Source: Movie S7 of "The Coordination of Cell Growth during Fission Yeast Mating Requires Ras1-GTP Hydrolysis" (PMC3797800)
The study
The authors ask what the GTP-hydrolysis (switching-off) step of the small GTPase Ras1 does in the response of Schizosaccharomyces pombe to mating pheromone. Ras1 acts through a MAPK cascade and, via the exchange factor Scd1, through the polarity GTPase Cdc42. They compare wild type, cells lacking the Ras1 GAP (Gap1) and cells carrying activating Ras1 mutations.

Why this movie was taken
It is one of four matching movies, one per genotype. Here the endogenous ras1 is replaced by Ras1 G17V, the equivalent of human Ras G12V, predicted to block GAP interaction. Cells also lack cyr1, so they respond to pheromone and divide at a small size. They express CRIB-GFP (greyscale), which binds and reports active, GTP-bound Cdc42. Cells sit on minimal-medium agarose with 10 µM pheromone. Single fluorescence panel; the brightest z-plane is used at each time. Images every 10 min, 100 frames (about 16.5 h if none are omitted). No clock or scale bar.

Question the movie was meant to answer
Where is active Cdc42 in these cells over time in pheromone, and what happens to cell shape and growth?

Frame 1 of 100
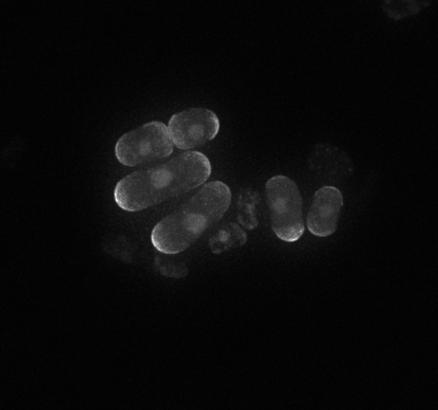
These fission yeast cells still polarise as they do in vegetative growth: active Cdc42 sits in broad caps at the rounded cell ends, where it directs actin cables, exocytosis and wall synthesis. CRIB-GFP lines the tips and is weak along the flanks. In the longer cells one end is brighter than the other, as expected if the two tips compete for a shared pool of Cdc42 activators. The fluorescence in each nucleus is a known tendency of this reporter and should not be read as Cdc42 signalling there.

In wild type, pheromone receptors feed Ras1, which drives the MAPK cascade and, through Scd1, Cdc42. In other studies Cdc42 patches then explore the cortex before one settles and grows a mating projection. Gap1 normally switches Ras1 off; G17V should keep it GTP-bound, so the test is whether Cdc42 can still be confined to one site when Ras1 cannot be turned off locally.

So far no cell has a projection. All are smooth rods or short ovals, and the stubby pair touching end to end are probably recent sisters, fitting the small division size of cyr1-deleted cells. The dim, mottled cells nearby look unhealthy or dead, and I would not use them to judge polarity.

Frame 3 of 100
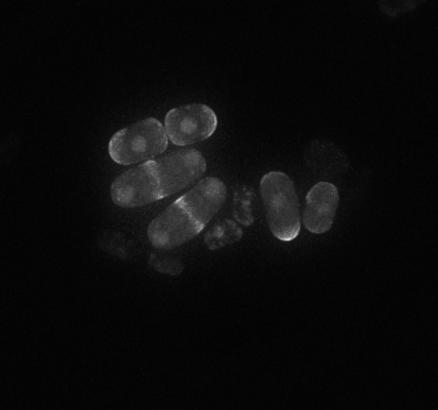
The two longest cells have gone through mitosis and moved active Cdc42 from their tips to the division site, within about 20 minutes. CRIB-GFP first appeared as patches on the cortex beside the still-undivided nucleus while the tips faded; ten minutes later it forms a band across each cell, with a daughter nucleus near each end and almost no tip caps. Growth at the ends probably pauses as Cdc42 and its activators are redirected to the cytokinetic ring, where they support septum building.

Constitutively active Ras1 therefore does not stop Cdc42 from leaving the tips and being confined to a new site on cell-cycle cue. Pheromone normally arrests cells in G1, so these two were probably already committed to division, and this says little yet about the pheromone response.

The non-dividing cells keep their tip signal; in the rod to the side, Cdc42 activity remains concentrated at one end. No cell has formed a projection.

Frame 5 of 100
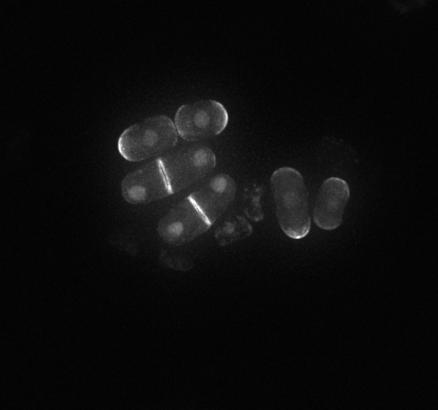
The two dividing cells have built septa across themselves, and active Cdc42 now lines the new division membranes. Ten minutes ago CRIB-GFP had tightened into a narrow band, brightest where it met the cell sides, consistent with a ring at the cortex. Now it forms a bright plate spanning each cell, and in the upper cell it resolves into two parallel lines, probably the facing membranes of the future daughters with unlabelled septum wall between them. Cdc42 there probably supports membrane delivery and wall synthesis. The daughters have not separated: their shared outline is still straight at the septum.

In the abutting pair, active Cdc42 has strengthened at the outer ends, facing away from each other. If they are sisters, these are the old ends, where fission yeast normally resume growth first. The side rod keeps its dominant tip, with a weaker cap opposite. Polarity in these Ras1 G17V cells thus still follows vegetative landmarks, with no mating projection.

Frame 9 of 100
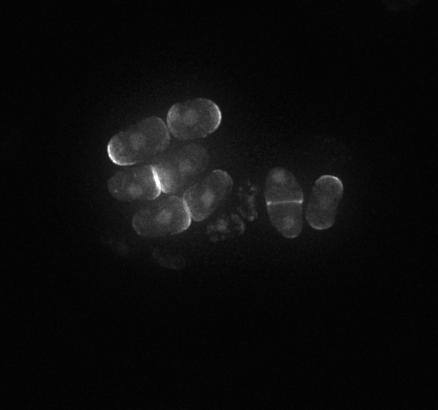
The two septated cells complete division. Their daughters come apart abruptly within the last ten minutes, after the septum had stayed flat and CRIB-GFP-bright for about half an hour. The straight outline breaks into a notch and the new ends bulge, as expected when glucanases digest the primary septum and turgor rounds the exposed walls. The nuclei have meanwhile moved back from the ends toward the middle of each daughter. Active Cdc42 remains at the new ends, though more weakly in the lower pair. One of those daughters briefly regained Cdc42 at its old end before separation, but did not hold it.

The side rod has entered division too: its tip caps faded as a patch appeared beside the nucleus, then a medial band, and now a thin septal line separates two nuclei. Pheromone had not stopped this cell, though it may already have passed G1.

The abutting pair keep their outer caps; one showed flank patches only fleetingly, too little to call exploration. There are still no projections.

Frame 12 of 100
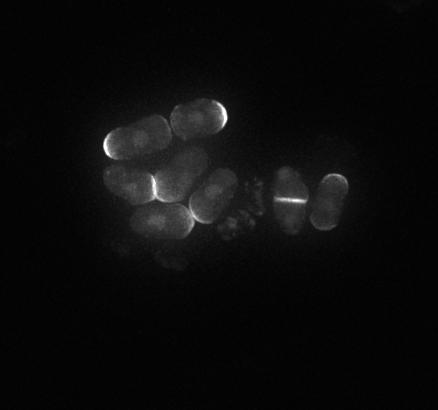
In the uppermost abutting pair, active Cdc42 is consolidating at the outer ends. CRIB-GFP forms tighter, brighter crescents there, and both cells have lengthened slightly. The shorter cell kept signal at both ends until the last ten minutes, when its inner end dimmed as its outer end brightened. One site probably wins activators such as Scd1, so Ras1 G17V does not prevent polarisation to a single end.

The newborn daughters still hold active Cdc42 at their new ends about half an hour after separation. In one, an old-end patch appears and vanishes within ten minutes, so no second site is established. Vegetative daughters usually resume growth at the old end; the new-end signal may be a cytokinetic remnant or a retained polarity site. Continued rounding has reduced the lower sisters' contact to a small area.

The side cell's septal signal strengthens but its daughters remain joined, so the septum is probably still maturing. No cell has a projection.

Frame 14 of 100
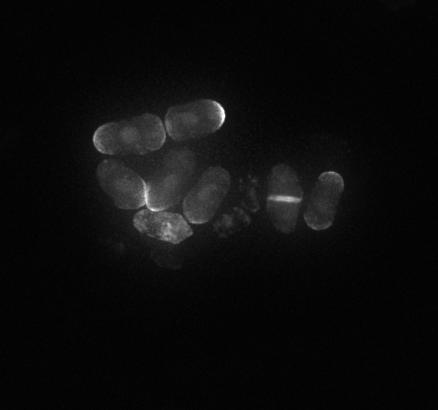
One of the newborn daughters collapses, probably by losing wall or membrane integrity, about 50 minutes after separating from its sister. Its new end, still lined with active Cdc42, first buckles into an angular point and its nucleus shifts. Within ten more minutes the cell has shrunk into a small, angular body with mottled fluorescence throughout, no cortical cap and no distinct nucleus, as expected once turgor is lost. Whether it dies or reseals cannot be told yet. Failure may have started in the wall at the new end, which is young and was the Cdc42-marked site, but no breach is visible. One collapse cannot be attributed to Ras1 G17V. The older mottled bodies nearby may have failed the same way.

The sister keeps a faint new-end cap. In the upper pair, the longer cell's outer crescent has weakened sharply, so the consolidation I described there was not stable; its neighbour keeps a strong outer cap. The side cell's septal signal has broadened, probably as its two facing membranes move apart, but its daughters remain joined. No cell has a projection.

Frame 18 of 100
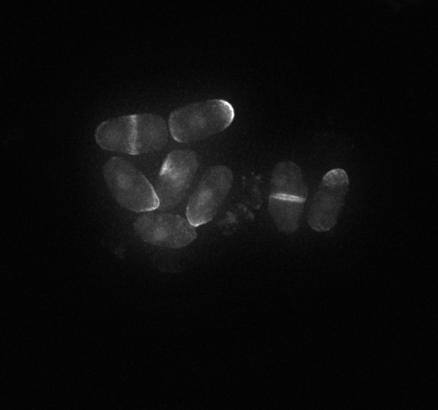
The collapsed lower daughter refills, regaining a smooth oval outline and a visible nucleus, so its failure was reversible, probably a wall or membrane breach that resealed and let turgor return. A second newborn daughter, in the middle of the cluster, does the same: it shrivels and turns mottled, losing the Cdc42 cap at its new end, then refills within about 20 minutes. Active Cdc42 reappears there as a single patch on the flank near the opposite end, so polarity can be re-established away from the old site despite Ras1 G17V.

The other two daughters now taper to points at their Cdc42-marked new ends, although one lost its signal for a frame. This could be the first focused pheromone growth, but there is no distinct projection yet.

The small cell beyond the side cell switches sites without collapsing: its opposite end becomes the brighter one for 10–20 minutes, then the original end wins back the signal. The longer upper cell moves Cdc42 from its tips to a medial band, so divisions continue in pheromone. Its neighbour keeps its outer cap and elongates there. The side cell's daughters remain joined.

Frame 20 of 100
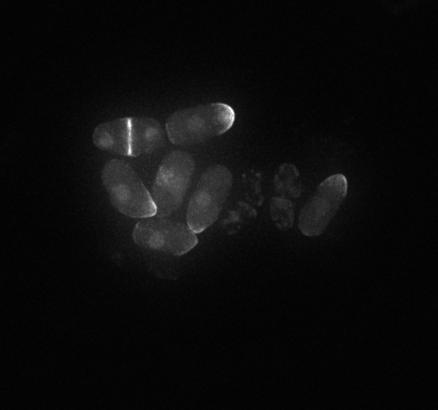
The side cell's two daughters collapse together within ten minutes, before separating cleanly. Their CRIB-GFP-lined septum disappears, and two shrunken, mottled compartments without clear nuclei remain. Simultaneous failure suggests that digestion of the septum, or of the wall around it, breached both cells, although no hole is visible. They have not refilled by the next frame, but earlier collapses reversed, so death is only probable. Repeated failure after septation hints at weak walls. Without the other genotypes it cannot be assigned to Ras1 G17V.

The small cell just beyond them stays intact and has settled on one site: its outer end keeps a single cap and tapers as the cell lengthens by about 7% in 20 minutes, the clearest one-ended growth so far.

The middle daughter loses its sharp flank patch, leaving a diffuse, speckled zone nearby. Active Cdc42 may have dispersed or moved onto the cell's upper or lower face; either way, that site was not stable. By contrast, the daughter on the cluster's outer left edge keeps Cdc42 at its pointed end.

The dividing upper cell now has two nuclei, and its broad band has sharpened into a septal line. Its neighbour's outer cap spreads over the whole tip dome, still a broad vegetative-like end rather than a narrow projection.

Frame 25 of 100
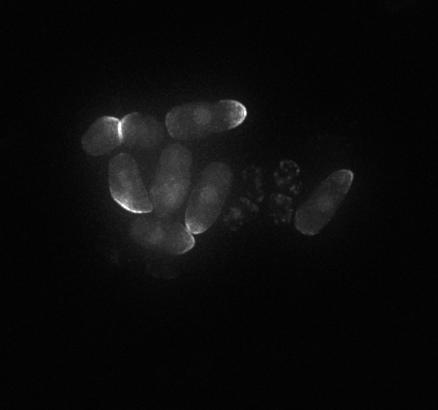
The outer left daughter loses its polarity site and re-establishes active Cdc42 beside the old one. CRIB-GFP had strengthened at its point, then the cell shrivelled within ten minutes and the reporter spread around the cortex and interior. It regained a smooth outline by the end, with a broad Cdc42 zone curving from the point along the outer flank. This collapse comes over two hours after separation, so failure is not limited to septum digestion; the growing wall may be weak. The taper I suspected was early pheromone growth has not become a projection.

The small cell beyond the side cell does best: one cap stays on its narrowing outer end and it lengthens by about another 10%. In the lowest daughter, Cdc42 jumps to the old end, disappears, then returns to the new end against its sister, so Ras1 G17V still permits relocation.

The upper divided cell splits from one side, hinging its daughters. Its neighbour keeps its cap, and the growing tip is now slightly narrower than the body. The side cell's daughters, about an hour without refilling, are probably dead.

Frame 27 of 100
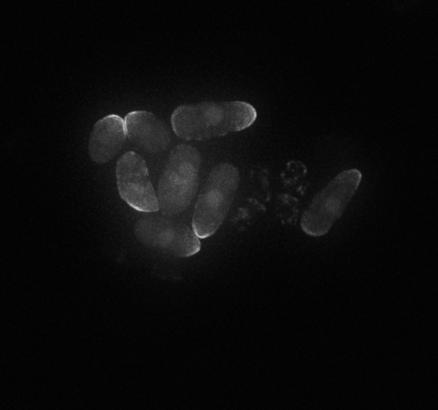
The outer left daughter fails again almost as soon as it has refilled. In the first ten minutes its interior turns mottled, its nucleus blurs and CRIB-GFP speckles appear on the inner flank and far end. By now the speckles have largely faded, but no clear nucleus has returned. Active Cdc42 survives along the outer flank but is weaker, so this is probably a partial leak rather than full collapse. Recovery from the earlier failure was therefore incomplete.

The upper sisters keep hinging apart. The notch deepens as the exposed new ends round up, with active Cdc42 spreading from the shrinking contact over those domes. Their neighbour's tip cap dims while its opposite end becomes faintly lined, perhaps the start of sharing Cdc42 between ends, though it needs to persist.

The lower two sisters hold Cdc42 at their adjacent new ends; in the longer one it sharpens into a crescent. The middle daughter still has no cortical site, although its nucleus is clearer. No cell has a projection.

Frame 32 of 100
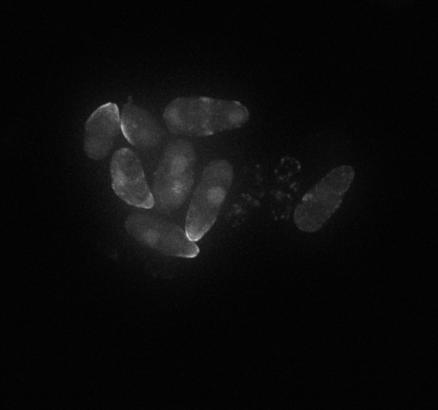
The outer left daughter is now cycling through failure and recovery. Active Cdc42 rebuilds along its outer flank, is lost as the interior turns mottled, then returns as a sharp cap at the point before the cell becomes mottled again within ten minutes. Resealing evidently restores polarity but not a durable wall.

The right-hand upper sister also shrivels, refilling within ten minutes with Cdc42 confined to the face toward its sister. A faint nub beside its former Cdc42-marked dome, present from the collapse onward, may be extruded cytoplasm. It is the first hint of where a breach occurs, though wall debris is possible.

The uppermost cell loses its tip caps and enters mitosis: a medial band now lies between two nuclei. The possible sharing between ends I noted at frame 27 was therefore not sustained. The small far cell, by now more than half again its starting length, also gives up its tip cap, and a patch of active Cdc42 appears on the cortex near mid-cell, probably the start of a division there too.

The lower sisters, by contrast, keep Cdc42 at their adjacent ends throughout and taper there. The lowest now has a narrow, extended tip, a better candidate for pheromone-directed growth but not yet a clear projection.

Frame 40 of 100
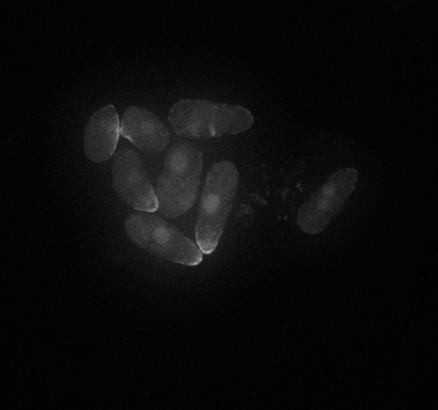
The collapsing cells recover, and active Cdc42 settles for longer at ends facing neighbours. The left-hand upper sister shrivels within ten minutes, refills within about twenty, and moves Cdc42 from its point to the flank facing its sister. The sister's broad crescent narrows to their contact, where its end now tapers. The outer left daughter, which I thought unable to make a durable wall, has kept a smooth outline and a strengthening tip cap since frame 36.

The lower sisters also hold contact-facing caps, apart from one brief dimming, and the longer one has clearly elongated. The lowest cell's narrow tip has become a broad taper, weakening it as a projection candidate. The middle daughter loses its diffuse Cdc42 zone and is stouter.

Two cells go through mitosis without a normal septum. In the uppermost, the nuclei moved back beside a septal signal confined mainly to one side; septation may be incomplete, or the septum tilted. In the small far cell, Cdc42 patches flicker on the cortex near mid-cell, two nuclei then lie toward opposite ends and come back together, and no septal band is seen, so it is probably binucleate. The side cell's collapsed daughters stay shrunken and keep fading, so they are almost certainly dead.

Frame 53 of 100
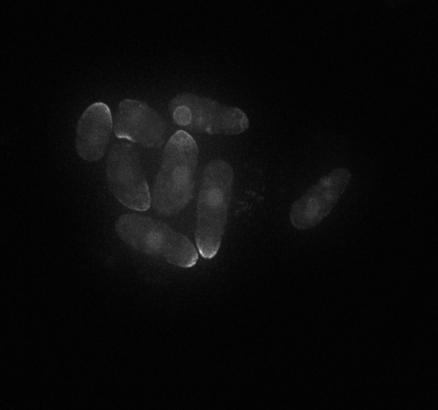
The lower sisters release active Cdc42 from their adjoining ends, sample other cortex, then return. Their caps fade over about 30 minutes; CRIB-GFP appears at the lowest cell's old end and as flank patches in its sister. The longer sister restores its contact cap first, the lowest about 20 minutes later. This is the clearest exploration so far: Ras1 G17V lets sites dissolve and move. The paired return probably reflects a landmark left at the shared birth ends; mutual pheromone signalling would need sisters of opposite mating type, unlikely in a single-pheromone assay.

The middle daughter, without a cortical site for hours, forms an end cap and holds it for about 90 minutes while that end extends into a tapering dome, still broad for a projection. The left upper sister shifts activity from the contact to an adjacent end. Its partner's zone wanders while its outline turns angular and its interior uneven, perhaps a partial leak, then returns to a flank.

The uppermost cell stays unseparated, with a septal remnant, a faint cap at its narrow end and a sharply rimmed round body, nuclear or vacuolar. The small far cell stays unseptated and uncapped, with an uneven interior and no further lengthening. Both look unhealthy.

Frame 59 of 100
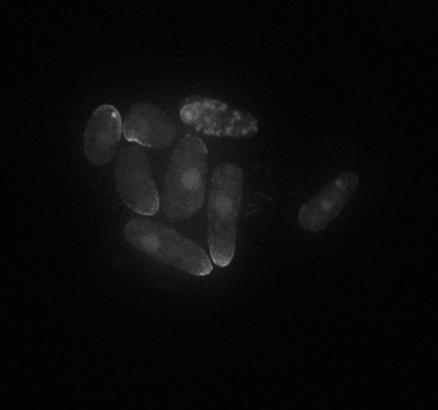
The middle daughter fails to keep the polarity site I described at its extending end. Its cap is still strong ten minutes into this interval and gone ten minutes later, while the cell stays smooth with a clear nucleus, so Cdc42 was released or inactivated without a collapse. After about 40 minutes with no stable site, CRIB-GFP gathers on the shoulder of the same end. Predicted loss of GTP hydrolysis by Ras1 evidently does not lock Cdc42 in place; Cdc42's own GAPs probably still turn it off.

Sites at cell contacts last longer. The lower sisters keep their facing caps, and the right upper sister keeps a thin zone against the outer left daughter, whose own cap sits at its far end, so that pairing is not mutual.

The uppermost cell deteriorates: over about 40 minutes it shrinks and fills with bright granules, slower than the earlier collapses, perhaps by vacuolation or condensation of its contents. The small far cell shows a flank patch for one frame, then only specks around its two compact internal bodies, possibly its undivided pair of nuclei. There is still no clear projection.

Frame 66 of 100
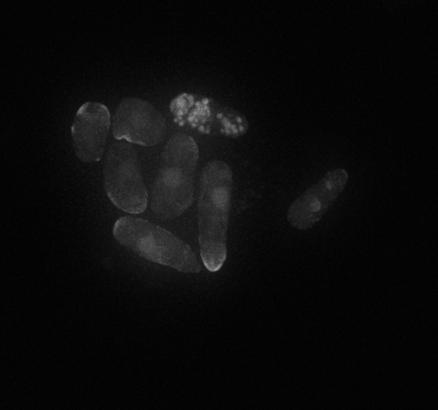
The lowest cell breaks down and repolarises at its opposite end. Its contact cap was strong 20 minutes into this interval; ten minutes later the cap is gone, and in another ten the interior is mottled and the nucleus distorted. It hardly shrinks, so this is probably a partial leak. As the cytoplasm smooths over the next 20 minutes, CRIB-GFP first lines the whole outline, including both ends, and then only the old end, leaving the contact tip dark. Resealing probably reset competition for Cdc42 activators, letting another landmark win.

Its sister keeps a bright cap at the contact and lengthens slightly, so that site does not require active Cdc42 in the partner, further evidence for a landmark within the cell rather than mutual signalling.

The left upper sister shifts activity from its facing flank to the adjacent end in the last 10–20 minutes, whereas its partner's contact zone persists. The middle daughter's shoulder signal only flickers. The uppermost cell's contents condense into round bodies in two clusters, one on each side of where its partial septum lay, so it looks severely damaged. No projection has formed.

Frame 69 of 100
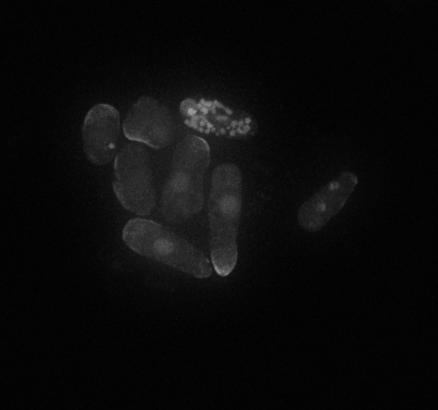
The middle daughter rebuilds a polarity site at the shoulder it had only been sampling. Active Cdc42 starts as a small patch and broadens over 20 minutes into a continuous cap on the end that grew earlier, so the flicker I saw at frame 66 has now consolidated, probably by positive feedback through Scd1 and perhaps guided by a retained landmark.

The outer left daughter does the reverse: its far-end cap dims and CRIB-GFP spreads up the outer flank, reaching the region nearest the left upper sister in two segments as the old end fades. The cell does not collapse, so this looks like a drifting site rather than a reset after a leak.

The right upper sister and the longer lower sister keep their contact sites. The lowest cell retains its old-end cap and a clear nucleus, supporting real recovery. The left upper sister keeps its end cap; its compact bright spots are transient and may be internal bodies. No projection has formed.

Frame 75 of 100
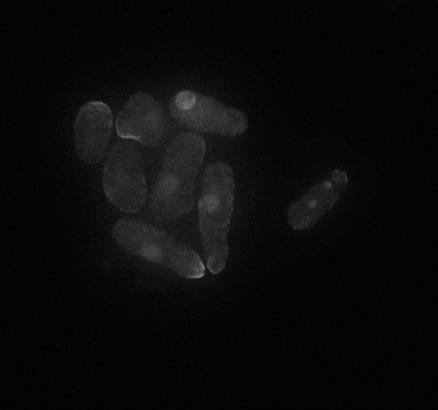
The lowest cell moves active Cdc42 from its old end back to the contact tip within ten minutes. CRIB-GFP first floods that tip as a block, then narrows to a cap that persists for the remaining 50 minutes. The cell stays smooth with a clear nucleus, so this is site switching without a leak.

Ten minutes after the switch, its longer sister, until then stably capped at the contact, shrivels. A bright line crosses the cell behind its former cap, perhaps membrane pulled in during plasmolysis. The cell is smoother with a clear nucleus by the end, but has only a trace of a cap. Failure at a long-focused Cdc42 site would fit local wall thinning, even a misplaced attempt at fusion without a partner, but no breach is visible.

The uppermost cell loses its granules within about 20 minutes and turns smooth, with one large round body. It may have refilled, or its contents may have mixed after death; it has no polarity site.

The middle daughter's cap dims to a thin lining on the same shoulder, so its consolidation weakened without moving; the right upper sister keeps its contact site, and the small far cell regains weak, unsteady signal at the end it grew from earlier. No projection has formed.

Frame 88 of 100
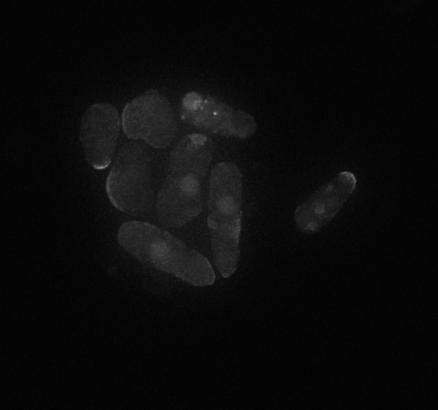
Active Cdc42 leaves one set of sites and reappears at others without whole-cell collapse, so Ras1 G17V still allows turnover. The longer lower sister rebuilds its contact cap within 20 minutes, supporting recovery from its leak. Both lower sisters lose their contact caps by frame 86 while staying smooth with clear nuclei; the lowest then lights its old end for one frame. In the longer sister a sharp line crosses the cell below its nucleus, like the one in its earlier collapse, and gives way to a diffuse zone near mid-cell, either a flank site or early division-site signal.

The small far cell strengthens the cap at its old growing end and holds it for nearly two hours, yet does not measurably lengthen. Active Cdc42 at a tip is therefore not enough for growth here; turgor or secretion may be failing.

In the last 20 minutes, the left upper sister switches from its upper region to a sharp cap at the opposite end, and its partner replaces a fading contact zone with one on the flank facing it. The outer left daughter spreads activity along a bulging flank. The uppermost cell becomes granular and irregular again, without a cap. The middle daughter's new patch may be internal. No projection has formed.

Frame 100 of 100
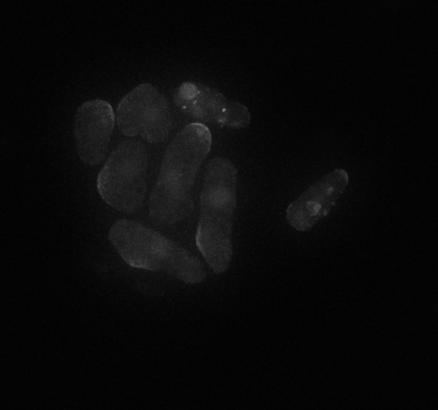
Active Cdc42 keeps relocating, but several sites now last long enough to reshape cells. The middle daughter holds a cap for most of these two hours while that end extends into a long, curved dome, so the patch I suspected was internal was probably this cap forming. It is the best late candidate for pheromone-directed growth, though too broad to be a clear projection.

The longer lower sister's mid-cell zone resolves into a flank site with an angular bulge and one nucleus, arguing against division. The lowest cell briefly recaps its contact tip, then bulges at its outer flank, away from its sister, so the two sites are not mutual. The outer left daughter keeps its zone on a swollen flank. The left upper sister switches ends again; the small far cell abruptly loses its long-held cap and shows specks along its flank.

No cell has divided since the two failed divisions about ten hours ago, fitting pheromone arrest, though poor health could contribute. Thus Ras1 G17V permits focusing and turnover of Cdc42, but growth yields mostly broad, misshapen cells. Attributing the instability or leaks to the mutation needs the matching genotypes.

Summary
Ras1 acts through Scd1 on Cdc42, which directs secretion and wall growth to one patch of cortex. At first these cells behave vegetatively: active Cdc42 caps the tips, then moves to division sites within 20–40 min. Four cells complete septa by about 3.5 h. Two later mitoses, at about 5–6.5 h, fail at cytokinesis: the uppermost cell makes only a partial septal signal, and the small far cell becomes binucleate with no septum. No later division was seen, consistent with pheromone arrest.

From about 2 h, cells abruptly shrivel or turn mottled. Several refill; the side cell's two daughters do not and fade away. Cdc42 zones form at ends, contacts and flanks, lasting from minutes to hours before fading or moving. The far cell grows by more than half from its ends, mainly one tapering end, in the first 4.5 h, then loses its cap and stops. By 16.5 h the surviving cells are mostly longer, bent or swollen, and the middle daughter has grown a long, broad dome.

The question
Active Cdc42 lies at tips (frames 1, 14), septa (frames 3–5, 14), and later usually in one cortical zone per cell, often at a contact or end (frames 27, 66). It is not spread over the whole cortex, and it relocates with or without collapse (frames 14–18, 53–59, 69–75, 88–100), so predicted loss of Ras1 inactivation does not prevent focusing or turnover. What suffers is persistence at one productive site: growth is broad, sometimes on flanks, with no narrow projection by frame 100. In the matching wild-type movie (S5), two clearly visible daughters instead settle on one end each by about frame 11 and extend narrow projections for many hours. The Gap1-lacking (S6) and Ras1 Q66L (S8) movies show moving sites, broad or bent cells and collapses, as here. This supports a role for Ras1 inactivation in holding one site, though each movie is a single small field. In other work, deleting Gap1 lengthens the lifetime of exploring Cdc42 patches (PMC6070293), so slower turnover, rather than none, may contribute. Weaker late signal may include bleaching.

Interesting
1. Cells collapse and refill, sometimes with Cdc42 at a new place (frames 14–18, 32, 66). Weak walls may breach and reseal, resetting polarity. The reversibility is well supported; the cause is not. One wild-type cell also turns mottled for a single frame (S5, frame 48), so G17V may raise the frequency rather than create the event. Propidium iodide, a wall-glucan reporter and osmotic support, compared across genotypes, would test it.

2. The lower sisters often hold Cdc42 at their shared contact and twice lost it together (by frames 43 and 86), but one kept it alone at frame 66. Wild-type sisters in S5 also cap adjacent new ends, so a birth-end landmark is the simplest explanation; mutual signalling would need opposite mating types. Confidence is moderate. Isolated cells and deletion of the receptor would test it.

3. Cdc42 activity and growth come apart. The middle daughter repeatedly loses its cap, returns to the same end and extends it (frames 44–100), whereas the far cell regains a cap at its old growing end and holds it for over two hours without lengthening (frames 77–92). A landmark may bias unstable sites, and growth may also need turgor and secretion that damaged cells lack. Confidence is moderate for the observations and low for the mechanism. Deleting tea1 or tea4 would test the landmark; imaging exocyst or actin at the far cell's kind of stalled cap would test the second.

